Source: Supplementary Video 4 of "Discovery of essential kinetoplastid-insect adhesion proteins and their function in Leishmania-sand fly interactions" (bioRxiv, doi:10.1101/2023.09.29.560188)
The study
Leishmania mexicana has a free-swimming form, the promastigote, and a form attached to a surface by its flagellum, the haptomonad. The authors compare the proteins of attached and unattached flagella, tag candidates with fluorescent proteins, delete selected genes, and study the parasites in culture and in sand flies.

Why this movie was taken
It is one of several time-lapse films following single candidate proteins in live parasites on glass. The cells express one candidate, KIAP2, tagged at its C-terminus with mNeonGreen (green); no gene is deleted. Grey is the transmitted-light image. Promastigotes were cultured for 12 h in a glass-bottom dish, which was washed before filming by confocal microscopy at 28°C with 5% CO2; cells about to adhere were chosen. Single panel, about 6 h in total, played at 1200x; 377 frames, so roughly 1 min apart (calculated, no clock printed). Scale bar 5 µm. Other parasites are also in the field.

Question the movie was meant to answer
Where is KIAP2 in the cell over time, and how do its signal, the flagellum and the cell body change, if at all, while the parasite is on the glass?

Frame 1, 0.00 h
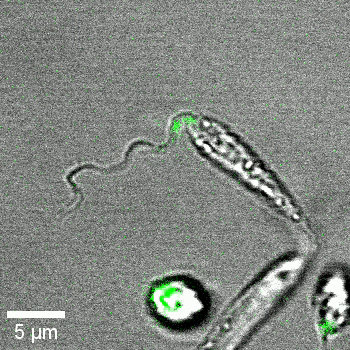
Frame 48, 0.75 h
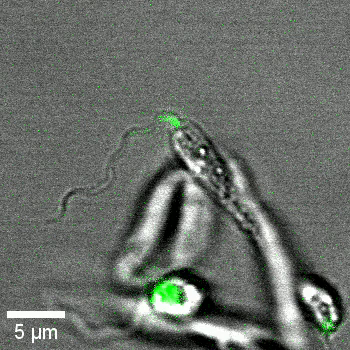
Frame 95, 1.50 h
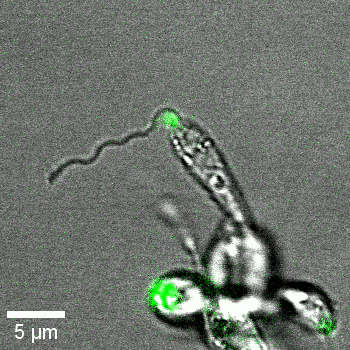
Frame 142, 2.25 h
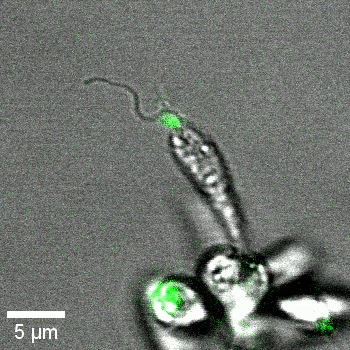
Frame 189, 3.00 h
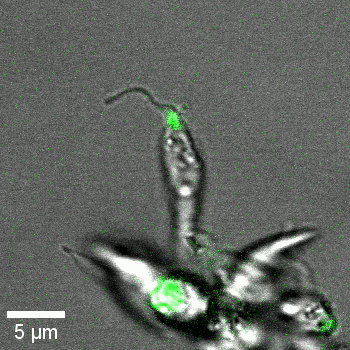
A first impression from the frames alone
Adhesion seems to start away from the flagellar exit, and the body then closes up to it. Seen: KIAP2 starts as two patches about 1.3 µm apart. The outer one stays put while the one at the exit, with the cell front, moves to it and they merge within minutes. Inference: the first grip forms a short way along the flagellum and force along it (motor-driven membrane or filament transport, or contraction of the KIAP2 network) reels the body in, which would set the very short anchor of a haptomonad. Alternatives are passive swinging or unbending of the proximal flagellum.

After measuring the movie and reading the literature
Parasite front closes onto a fixed flagellar spot
In one cell, over the first ten minutes or so of the film, the front of the parasite closes a gap of about 1.3 µm to a fixed spot on its own flagellum, a small example of behaviour the authors already describe in another film, although they cite this film as a case where adhesion begins at the flagellar exit.

The reeling-in idea lacks its deciding test here. If the attachment shifts along the flagellum, the part beyond it should gain about 1.3 µm. I find no gain, with scatter as large as that. Contact and the axoneme are not imaged.

What is seen, in one cell, is clear. When a Leishmania promastigote settles on glass it grips with its flagellum and becomes a short anchored cell. In frames 1-3 two KIAP2 patches lie 1.2-1.3 µm apart; in frame 4 they are 0.8 µm apart, and then one remains. Signal on the exit side falls from 0.4-0.7 of the fixed spot to a steady 0.12 ± 0.04. The outer patch stays within about 0.1 µm and a neighbour barely moves. A granule at the cell front moves from about 2.6 to 1.6-1.7 µm from the spot within about ten frames and stays. At matched body direction, early and late distances still differ (2.67 against 1.58-1.73 µm), which argues against passive swinging.

Adhesion at the outer patch is inferred from its immobility. KIAP2 also sometimes extends along the flagellum in KIAP1 and KIAP3 knockouts that attach poorly, so its extension alone is weak evidence, and the film starts with the process under way.

In all three other films, one cell each, the body comes to a spot on the flagellum; it is steady in Videos 1 and 3 and shifts by about 0.7 µm late in Video 2. Video 3, also KIAP2, shows two ways of closing. First about 4 µm of flagellum passes from the near side to the far side of the spot with the total unchanged, so the attachment shifts. Later the gap falls from 5.7 to 2.4 µm with no gain beyond it, while a loop forms. A 1.3 µm gap could close either way. No film separates a motor from a contracting network.

The general finding is the authors' own, from Video 3 and Fig. 2e, including the possible traction force. Their earlier eLife paper already describes both sliding and loops. What is left is narrow: they cite this film as adhesion at the exit with KIAP2 only there, and show it at 0 and 42 min, so the merging is not shown. Whether their two patterns are one sequence cannot be judged from one cell. More cells filmed from before contact would settle it. Confirmed, already in the source paper, low interest.

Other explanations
1) Folding or bending of the flagellum near the body, without shift: about 40% as the main way the gap closes here. For: no contour gain here; the last 3.3 µm in Video 3 closes this way. Against: no loop is seen here, and it does not spring back at any body direction.
2) Passive swinging: under 5%, against the angle-matched comparison.
3) Body tilting upright, shortening projected distance: about 10% as a contributor. The front stays sharp in frames 1-24, but there is no z-stack.
4) KIAP2 redistribution alone: under 5%, because the granule moves too.
5) Drift, noise or display scaling: under 3%.
6) Motor pulling versus KIAP2 network contraction: cannot be separated.

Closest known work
NEAREST: PMC11322530 (opened; published version of the source): same two-focus approach in another KIAP2 cell; also calls Movie 4 adhesion at the exit. Left as new: the 1.3 µm gap closing in Movie 4, in 1 cell.
PMC10195081 (opened; same species, eLife 2023): first adhesion at any point along the flagellum; 'the attachment region appeared to slide along the length of the flagellum'; 7 of 10 cells formed a loop bringing the body close. States both modes seen here, without KIAP2 or the lengths measured here.
PMC11520290 (opened; Crithidia): first contact at the flagellar base, then shortening; no such approach in the passages read.
PMC13416946 (opened; KIAP4): adhesion points along the flagellum; no KIAP2 gap closing in the passages read.
PMC3679542 (search abstract only): Chlamydomonas dynein pulls cells through paused membrane adhesions; a possible mechanism, untested here.

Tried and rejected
Contour test of sliding in this film: no gain, scatter too large, some traces cut corners. In Video 3 the same trace is not smooth: 8.3, 7.3, 6.9, 7.7 µm in frames 26-34 before 10.8 in frame 36; frame 33 sums to 18.1 against about 22 µm elsewhere, so part of the tip was probably missed. Automatic body mask and granule picker failed and were replaced by a hand-seeded track. Two-spot fits after frame 4 were rejected as noise or distal tail. The green view mixes in transmitted light. The other cells in the field were not counted, because they are out of focus or overlapping in the frames supplied.

